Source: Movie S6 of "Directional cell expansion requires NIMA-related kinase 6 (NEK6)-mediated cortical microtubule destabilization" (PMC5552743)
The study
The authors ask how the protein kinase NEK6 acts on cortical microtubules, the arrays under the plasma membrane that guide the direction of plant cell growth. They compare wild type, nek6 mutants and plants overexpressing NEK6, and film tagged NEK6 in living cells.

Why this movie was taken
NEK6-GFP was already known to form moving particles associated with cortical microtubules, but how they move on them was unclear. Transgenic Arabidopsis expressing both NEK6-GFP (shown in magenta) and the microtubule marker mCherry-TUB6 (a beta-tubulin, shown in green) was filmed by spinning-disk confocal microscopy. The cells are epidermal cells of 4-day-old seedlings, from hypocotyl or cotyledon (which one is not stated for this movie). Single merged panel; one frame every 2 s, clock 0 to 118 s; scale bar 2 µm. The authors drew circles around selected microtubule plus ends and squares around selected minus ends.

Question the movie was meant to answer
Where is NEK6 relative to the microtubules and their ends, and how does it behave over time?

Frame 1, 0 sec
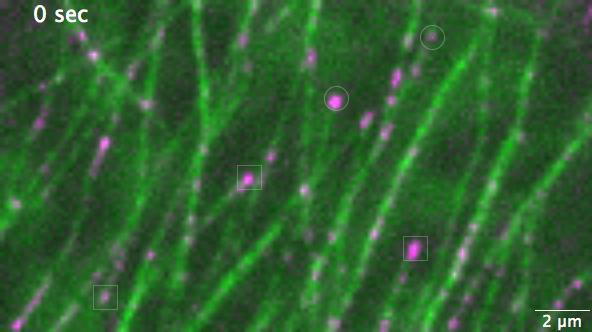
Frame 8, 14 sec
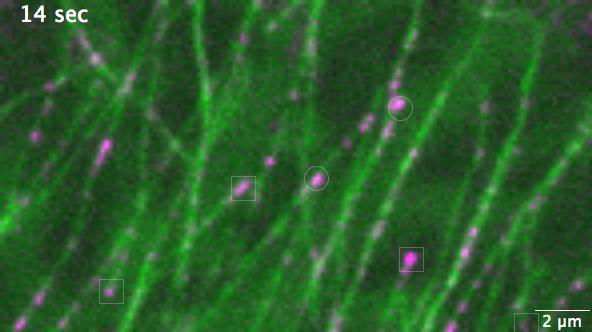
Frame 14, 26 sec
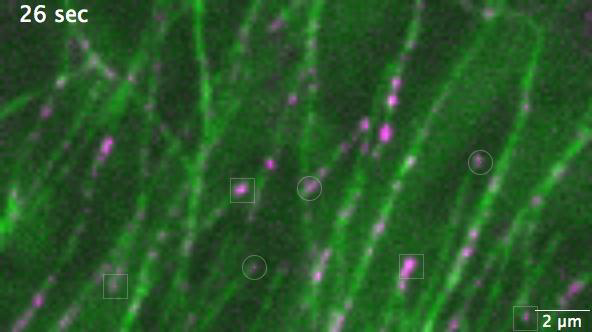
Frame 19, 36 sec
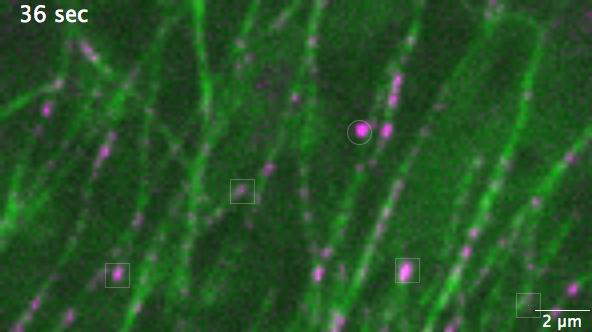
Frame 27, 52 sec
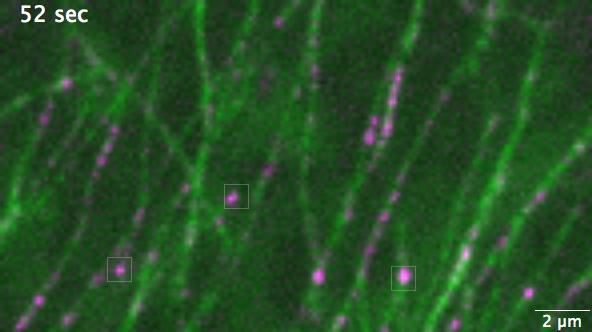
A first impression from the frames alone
Minus ends almost stop retreating when they carry their most compact, bright NEK6. Seen: the left-most minus end creeps about 2.8 µm from 0 to 96 s (about 1.7 µm/min). Its NEK6 goes from barely visible to one of the brightest particles, and it then hardly moves from 104 to 118 s. The brightest minus-end particle moves about 0.8 µm in the first 36 s but only about 0.2-0.3 µm from 68 to 118 s, although it dims over that later period. Known: released minus ends in plant arrays usually shorten slowly. Inference: dense NEK6 at a minus end may cap it or mark a pause, which is the opposite of the simple expectation that more of a destabilizer gives faster loss. Alternatively, the microtubule has vanished (both marks end before or near the stall), or the end has reached a barrier. My earlier notes treated loading mainly as a sign of shortening and did not draw this out.

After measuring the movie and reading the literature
NEK6 brightness does not set when ends stall
Two NEK6 spots on retreating microtubule ends really do stop, but brightness does not predict stopping, and meeting another spot or microtubule is only a possible cause.

In plant cells, microtubules lose subunits slowly from their minus ends. NEK6, a kinase thought to promote disassembly, rides on shrinking ends. The first reader saw two such ends almost stop when their NEK6 was brightest, and suggested that dense NEK6 might cap them.

What could not be tested comes first: raw channels, kinase-dead NEK6 and many minus ends of known polarity were not available.

The stops are real in 2 of 2 named ends. The left one creeps at 1.5-1.9 µm/min and is flat for the last 14 s. The bright one slows from 1.43 to 0.28 µm/min at 38 s (36-40 s). Drift does not explain this.

The link to brightness fails at 3 of 3 marked minus ends. NEK6 rises on the left end at 36 s without lasting slowing. The bright particle is saturated while moving, and stays slow as its signal halves. The central end rests and moves at equal signal, and rests again when dim. Over all spots, 307 windows, rho is -0.10 with p 0.07; bright spots have a slightly lower median speed but are as often fast. S7 shows no relation and S8 the reverse, with growing ends included there.

Each named stall coincides with something visible. The left particle merges with a nearly still NEK6 spot at frames 50-53. A tubulin line appears at the bright particle at frame 20, the frame in which it slows. I first took such encounters as the cause. A further test narrows this. Ends with another NEK6 spot within 15 px were not slower, the bright particle met a small spot earlier without stopping, and the central end rested with no spot near. Spot contact alone is therefore no brake. A second microtubule as the brake rests on one case. I give encounters about 45% for the two stalls and ordinary pausing about 30%.

The source paper already reports NEK6 at intersections, slow minus ends at 1.4±0.6 µm/min, and transfer between microtubules, with a plus-end pause in Figure 5c. Supplementary Figure S3 concerns plus ends only. Plant minus ends normally pause or shorten slowly, and SPR2 is the known protein that slows them; its primary papers could not be opened.

So the stalls are confirmed, capping by dense NEK6 is not supported, and the cause remains open. What is left as new is small: at three minus ends, brightness and stalling are uncoupled.

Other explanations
1. Ordinary minus-end pausing: minus ends in plants predominantly pause or depolymerise. For: the central end rests with no spot nearby and resumes. Against: the coincidence in both named stalls. About 30%.
2. The filament was used up and left a parked particle. For: no tubulin behind the left particle while a persistent line lies ahead; the left mark ends about 8 s before the stall. Against, for the bright end: tubulin above and below it throughout the stall. Merged tubulin cannot show which filament that is. About 15% as the main cause of both; more for the left alone.
3. Dense NEK6 caps the end (first reader). For: left brightest when stalled; bright end peaks near its break; slightly lower median speed of bright spots. Against: all three ends' histories, and S7 and S8. About 7%.
4. Drift, focus or display. Against: small drift, no repeated frames, mean spot brightness 50 to 47 over the movie. About 3%.

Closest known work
Nearest: PMC5552743 (opened, source). Same movie, slow NEK6-labelled minus ends, NEK6 at intersections and switching tracks. Left as new: only that brightness and stalling are uncoupled at three minus ends.
PMC10980340 (opened, commentary): plant minus ends predominantly pause or depolymerise, and SPR2 slows their loss. Same behaviour; different protein.
PMC10756542 (passages opened): SPR2 stabilises minus ends after severing at crossovers; different protein.
PMC13714603 (passages opened): NEK family; no minus-end pausing in what was read.
PMC5839793 and PMC5860991 (SPR2 primary papers) could not be opened.

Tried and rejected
Brightness-dependent slowing (main, S7, S8). Spot proximity as a general brake: no slowing, in fact faster in 3 of 3 ends, though only 8 near windows. Within-track correlations in main-movie long movers, -0.5 to +0.8, no consistent sign. Left-end breakpoint at 54 s (29-83 s) missed the stall near 104 s, and the -1.0 correlation before it was discarded as an artefact of that break; it is from few windows, in the direction of the first reader. NEK6 riding the new front: faint at frames 20-24 only. Drift and bleaching as causes.

